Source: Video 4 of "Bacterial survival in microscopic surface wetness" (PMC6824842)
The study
The authors let bacteria in dilute minimal medium (half-strength M9 with glucose) dry on the glass bottom of multi-well plates at controlled humidity, as a simple stand-in for microscopic wetness on leaves. They study the microdroplets on the macroscopically dry surface and the state of the cells.

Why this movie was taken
It accompanies a check of the live/dead assay used in the study. Pseudomonas fluorescens A506 went through the standard drying experiment (28°C, 85% relative humidity), then was kept at 95% relative humidity for 84 h before filming. The strain carries YFP, and the assay uses propidium iodide for cells with damaged membranes, but this movie is greyscale, apparently transmitted light, with no fluorescence colour visible. Single panel; the caption refers to cells within a microdroplet, presumably the large central one. Plays at real-time speed; no clock is printed, the frame interval is not stated and many frames are repeats. Scale bar 20 µm.

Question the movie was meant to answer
After drying and a period at high humidity, do cells in a microdroplet show any visible sign of activity or not, and if so, which cells and where?

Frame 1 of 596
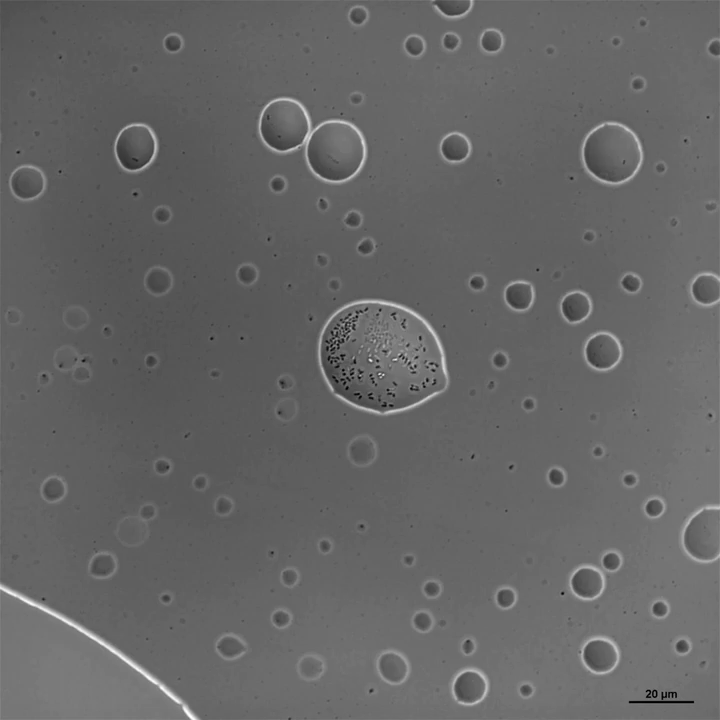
Pseudomonas fluorescens cells here live in the liquid that remains after a surface looks dry. In such systems, dissolved salts hold water by deliquescence, so the M9 residue probably keeps these droplets wet but salty; the 95% humidity should have let them take up water and become less concentrated. The bacteria must balance osmotic stress, keep their membranes intact and maintain the proton gradient that, in pseudomonads, drives the polar flagella. Swimming would therefore show that a cell is energised and has working flagella, independently of the propidium iodide test. Stillness would not prove death, since living cells can attach to the glass or stop swimming.

The surface is now a patchwork of separate habitats. The central droplet, nearly 40 µm across, holds well over a hundred rods, packed along one side and scattered elsewhere, many in pairs or small clusters that may include recent divisions. Most nearby droplets hold no obvious cells or only one or a few. Most rods are dark and sharp, probably lying near the glass, while a pale group toward the middle and upper part more likely sits at another height than in a different physiological state. The rods keep distinct outlines, with no obvious mass lysis, but one frame cannot reveal which are active.

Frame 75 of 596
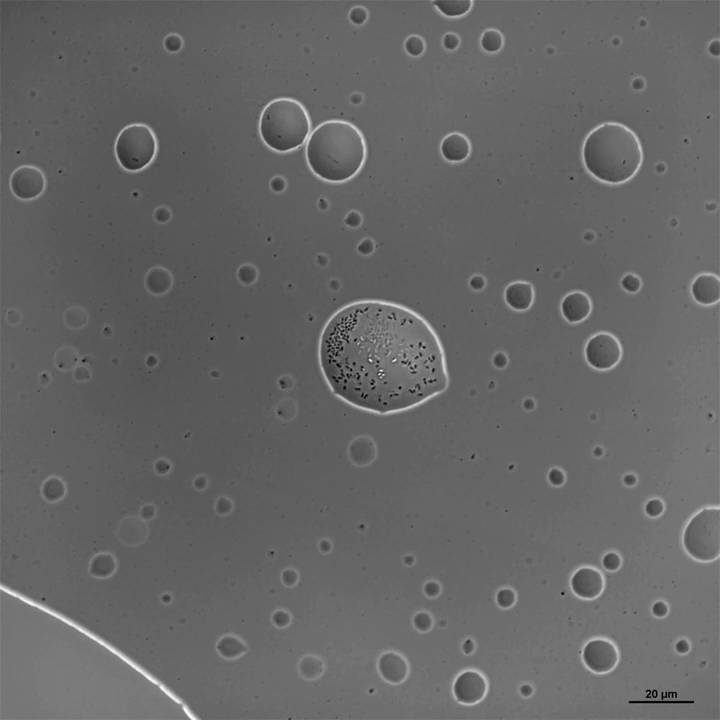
Some *P. fluorescens* cells in the central droplet are swimming, so after drying and 84 h of high humidity the pocket is fluid and those cells drive their flagella. Between frames 18 and 51 one rod runs about 11 µm along the lower margin, away from the pointed end, and from about frame 44 another follows the opposite rim toward the dense patch. Diffusion does not carry a rod many body lengths one way, and neighbours left in place beside these paths rule out stage drift or a general current. At 30 frames per second, which is assumed, the speeds are about 10 µm/s. A run needs an energised membrane, so these cells are alive.

Most other mobile rods only jostle and turn, in the crowded patch as elsewhere, as expected of Brownian motion. In the middle, four bright cells stay fixed and are probably attached, although a fifth bright cell joins them at about frame 20; brightness therefore does not mark a dead or immobile class. The few rods in neighbouring droplets do not move.

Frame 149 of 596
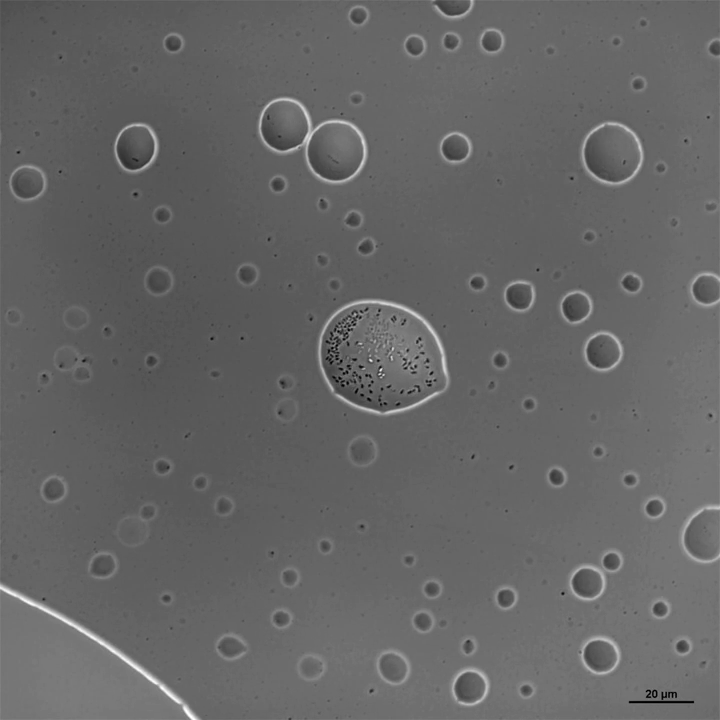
Swimming *P. fluorescens* cells keep crossing a population that mostly jostles. Around frames 86 to 107 a rod travels along the upper rim toward the dense patch, and from frame 100 to 124 another covers about 10 µm of the lower margin, heading away from the pointed end. A third comes from the interior to that margin. Different swimmers head different ways, so independent propulsion explains them better than flow. The crowded patch stays dense because its rods shift in place. The interval is probably only seconds, too short for growth or division to rearrange the cells.

Cells therefore differ within one droplet: a few swim, many free rods diffuse, and others are fixed. The four-cell bright group and much of the pale group hold position. The bright visitor stays beside that group but swivels, and another bright rod nearby turns through many angles, so brightness does not mark an immobile class. Some dark rods, including a few at the angular bend of the lower rim, also barely move. Bright cells may lie higher in a domed droplet, though this is a guess.

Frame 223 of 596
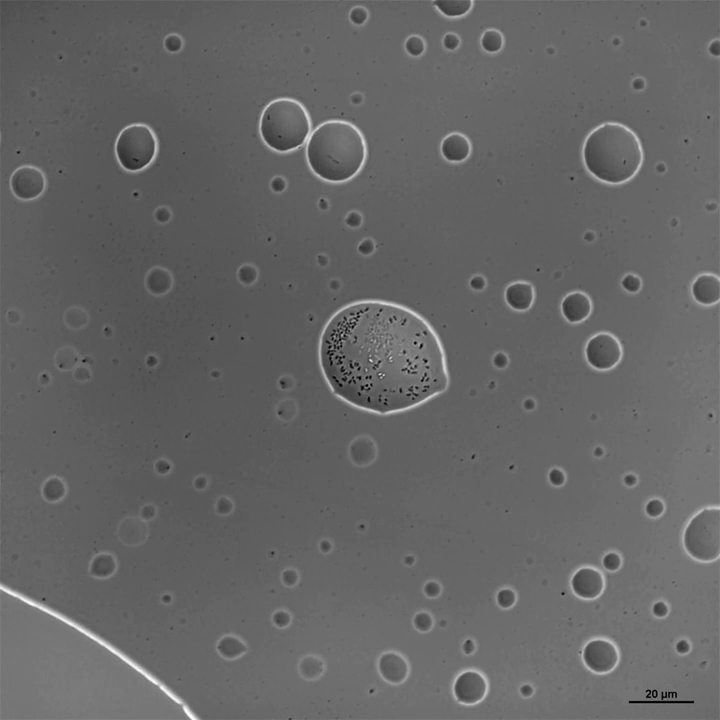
The *P. fluorescens* swimmers now show long runs that hug the rim. One rod leaves the side of the dense patch at about frame 153 and follows the lower margin for over 20 µm, passing the angular bend by frame 215. Between frames 198 and 215 another rushes about 14 µm along the opposite rim toward the pointed end, near 25 µm/s if the file plays at 30 frames per second. These opposed paths argue against a circulating flow, and their length and straightness exclude diffusion. In microchannels *P. putida* also swims parallel to walls, with occasional escapes (PMC8092623), so the sloping edge here probably guides cells similarly.

A further rod swims from the dense patch toward the middle, so the patch can release swimmers, although most of its rods only shift in place. The four bright central cells remain fixed. The fifth bright cell beside them leaves by about frame 175, so it was a visitor and not part of an attached group.

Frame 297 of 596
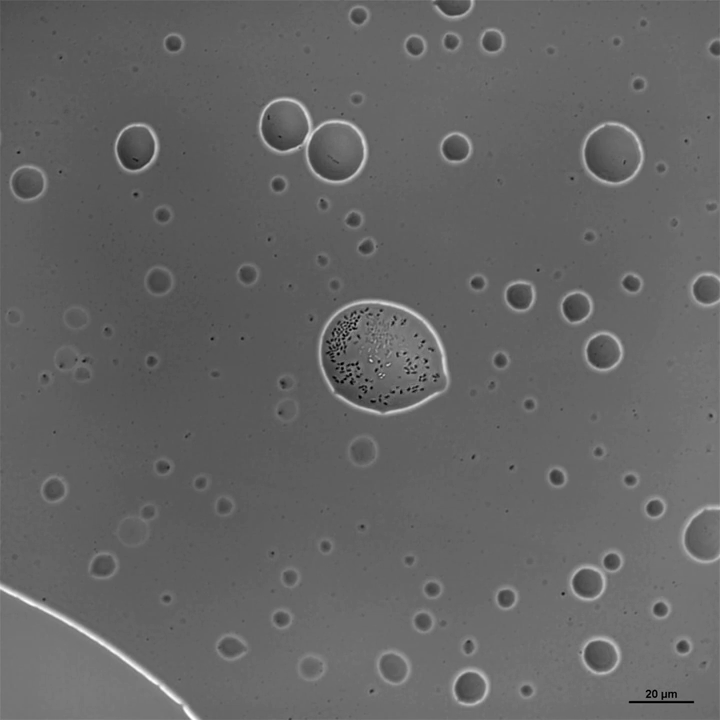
*P. fluorescens* swimmers carry on along the margins while slower cells meet and part without building lasting groups. One rod follows the upper rim to the dense patch by about frame 253. Two others use the same stretch of lower margin toward the pointed end, the second covering about 14 µm between frames 272 and 294, near 20 µm/s if playback is 30 frames per second. That is typical of a swimming pseudomonad: *P. putida* runs at 15 to 29 µm/s depending on flagellar mode (PMC5711944). The liquid is therefore not thick enough to stop a flagellum, despite the salts it probably contains.

The loose group beside the lower edge has opened into a string of rods, mostly through small diffusive steps, so those cells are probably not bound by matrix. The four bright cells keep their places, while a bright rod near them still turns. The droplet outline hardly changes and no cell crosses into a neighbouring droplet, so swimming is confined to this one pocket.

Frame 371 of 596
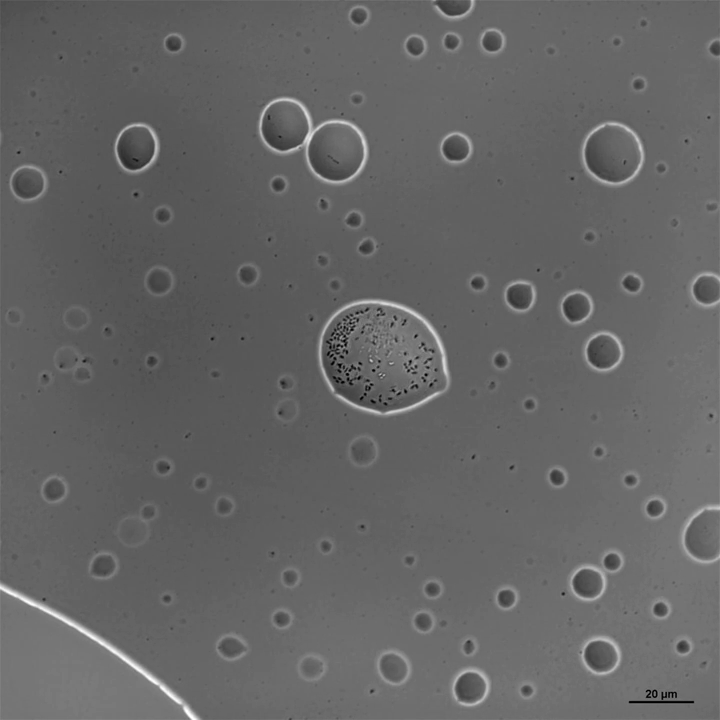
Swimming *P. fluorescens* cells use both the rim and the open middle of the droplet. Between frames 341 and 357 a rod covers about 12 µm along the upper rim, away from the pointed end, at roughly 22 µm/s if playback is 30 frames per second. From frame 347 another leaves the neighbourhood of the bright four-cell group and crosses the centre toward the dense patch, where few other dark rods move. It passes cells that stay still, which shows that the pale and bright centre is not a solid plug and that stillness there belongs to individual cells.

The persistent zoning does not contradict swimming, because only a few cells swim at any moment. The string along the lower margin scatters into pairs and singles by small steps, as Brownian motion would do. The crowded patch keeps most rods through jostling in place, and a small star-shaped group of dark rods nearer the pointed end also largely holds its arrangement. Attached, diffusing and swimming cells therefore share the same liquid.

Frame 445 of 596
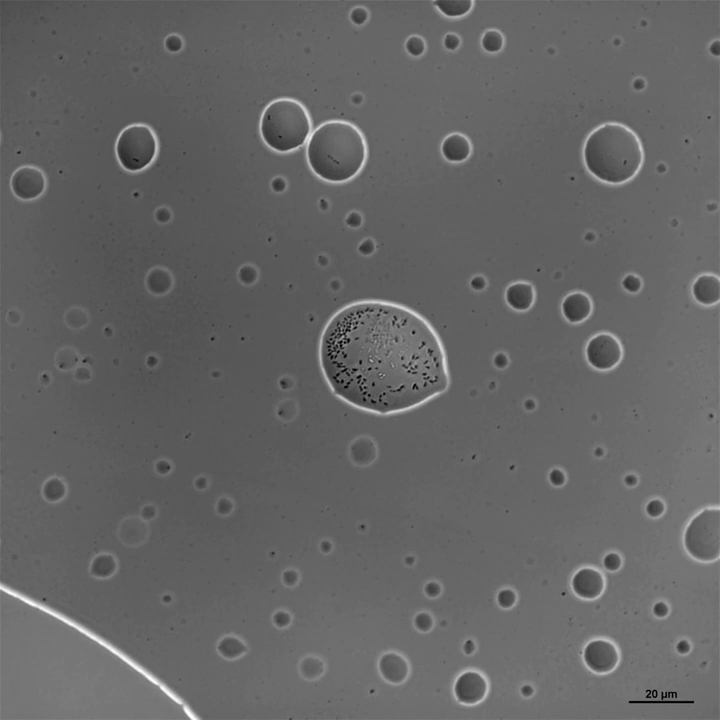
The interval contains some of the fastest *P. fluorescens* swimming so far. From frame 383 to 398 a rod shoots from the lower margin across the open interior, about 14 µm, near 29 µm/s if playback is 30 frames per second. It passes beside the star-shaped group of dark rods without dislodging it. A second rod crosses about 11 µm from the inner edge of the dense patch to the loose crowd beside it, and a third follows the upper margin back to the patch. Cells therefore leave and reach the patch, even though most of its members only jostle.

Near the lower margin several dark rods come together in a short, wavy line. It assembles within seconds from existing cells, so it is not a chain made by division, and it is too recent to show adhesion. The liquid probably thins toward the rim, which could hold rods in a shallow layer and favour such encounters. The four bright central cells stay fixed. They have faded while the motionless rods in neighbouring droplets have darkened, so a slow focus change explains the fading without any change in the cells.

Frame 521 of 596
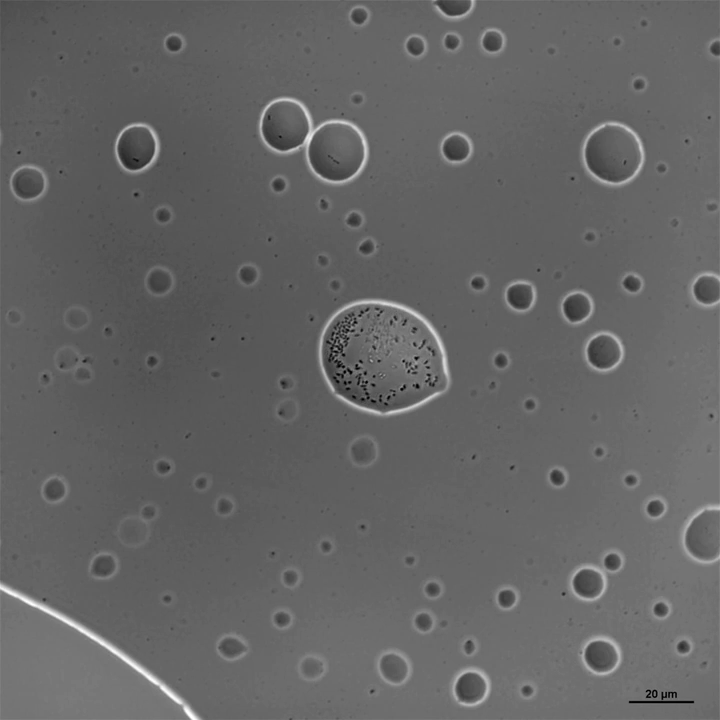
*P. fluorescens* swimmers still patrol the rim. From frame 497 one rod leaves the angular bend of the lower margin and swims steadily toward the dense patch, covering about 12 µm by frame 521. Other rods run along the outer side of the patch and along the upper rim near the pointed end. Traffic in both directions again points to individual propulsion, so some cells remain energised and well able to swim.

The rods of the short, wavy line spread out along the same arc after about frame 490, into singles and pairs. They came apart by small steps, so the line was an encounter and not a dividing chain or a glued aggregate. The dense patch also changes mainly by jostling: rods that can be followed there typically shift about half a micrometre over such an interval, so many of the same cells remain. Attachment or crowding probably holds them. The bright four-cell group and several dark rods at the bend stay fixed to within a fraction of a cell width.

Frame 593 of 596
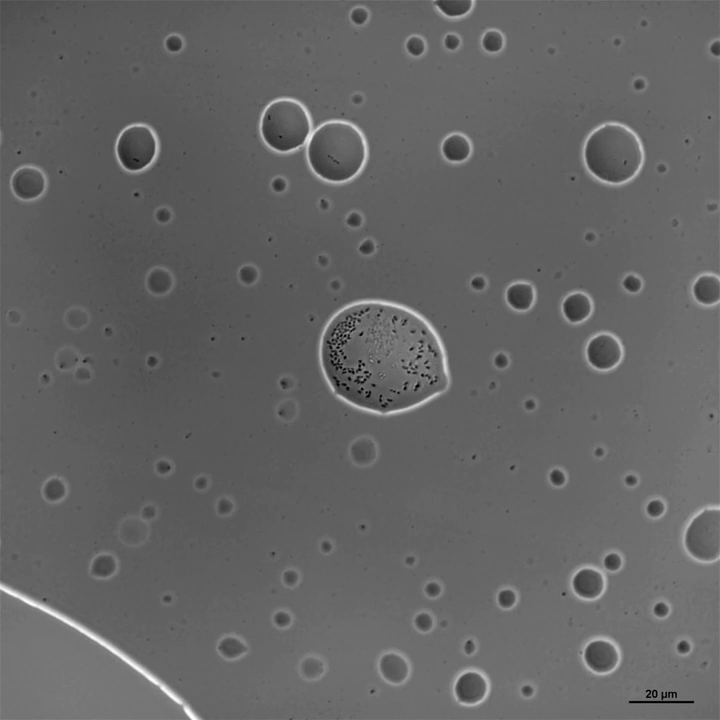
*P. fluorescens* cells swim up to the end of the movie, without sign of running down. Near frame 550 a rod moves along the outer side of the dense patch, and around frames 571 to 585 another covers 7 to 8 µm of the lower margin toward the bend. Most free rods still only jostle. Between the dense patch and the lower margin, scattered rods have bunched into a clump at the inner side, next to the patch. The patch itself keeps nearly the same number of rods and most of its arrangement, so it is a lasting, jostling crowd that swimmers occasionally join or leave.

The answer is therefore yes, for some cells. Swimmers occur mainly along the rim but also cross the interior, many dark rods diffuse, and others stay fixed beside them, as does the bright four-cell group. Swimming shows that some cells kept or regained an ion gradient after drying. The few rods in neighbouring droplets do not move. Without the propidium iodide signal, stillness cannot be read as death.

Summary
The movie shows *Pseudomonas fluorescens* in liquid left on a macroscopically dry surface. Salts in the residue probably hold this water by deliquescence, and the 95% humidity should have diluted it. At frame 1, one droplet about 40 µm long holds roughly 150 dark rods, while most neighbours hold few or none. Within it the cells behave in three ways throughout. A few at a time swim, on directed runs of 5 to over 20 µm, mostly along the rim (for example frames 153-215, 198-215, 272-294 and 497-530) and sometimes across the interior (383-398). Many more jostle by small, undirected steps, as Brownian motion would produce; a string near the lower margin at frame 297 and a wavy line at 445 form and disperse in this way. Others stay fixed, including four bright central cells and several dark rods. The dense patch persists, with most of its rods shifting in place. No clock is shown; if the file plays at 30 frames per second it lasts about 20 s, too short for division to explain the regrouping, and typical runs are at about 10 to 25 µm/s. Similar speeds are known for swimming *P. putida* (PMC5711944).

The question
Answered for activity, not for death. Some cells in the central droplet visibly swim from the first seconds to the end, which means that they are alive, with an ion gradient and working flagella after drying and 84 h at high humidity. Their runs go in different directions past stationary neighbours, so neither diffusion, flow nor stage drift explains them. They are a minority, a few at any moment, although swimmers inside crowded areas are easily missed. Jostling rods give no evidence either way. The few rods in neighbouring droplets do not move, and without the propidium iodide signal these and the other still cells could be attached, resting or dead.

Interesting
1. Most visible cells share one droplet, although neighbours of about half its width hold almost none. Cells and their secretions might help retain water, or an early cluster might have been stranded there. The uneven occupancy is clear, its cause uncertain. Test: film the drying, and compare live cells, killed cells and cell-sized beads.

2. Swimmers favour the rim: about 60% of the positions on their clearest runs lie within 3 µm of the edge, against about 35% for dark rods in general. The thinning liquid and the contact line probably guide them, as walls guide *P. putida* in microchannels, with occasional escapes (PMC8092623). I am fairly confident of the pattern, less of its cause, because swimmers are easier to see in the sparse margin. Test: high-speed, three-dimensional tracking of wild-type and non-flagellated cells in droplets of different size.

3. Dark rods occupy the periphery, with paler or bright ones centrally, but both kinds include fixed and moving cells: one bright rod joins the fixed group at about frame 20 and leaves by about frame 175. The bright cells fade during the movie while motionless rods in neighbouring droplets darken, as a slow focus change would cause. I therefore favour cell height in a domed droplet over a separate physiological state, with moderate confidence. Test: focal stacks with YFP and propidium iodide.

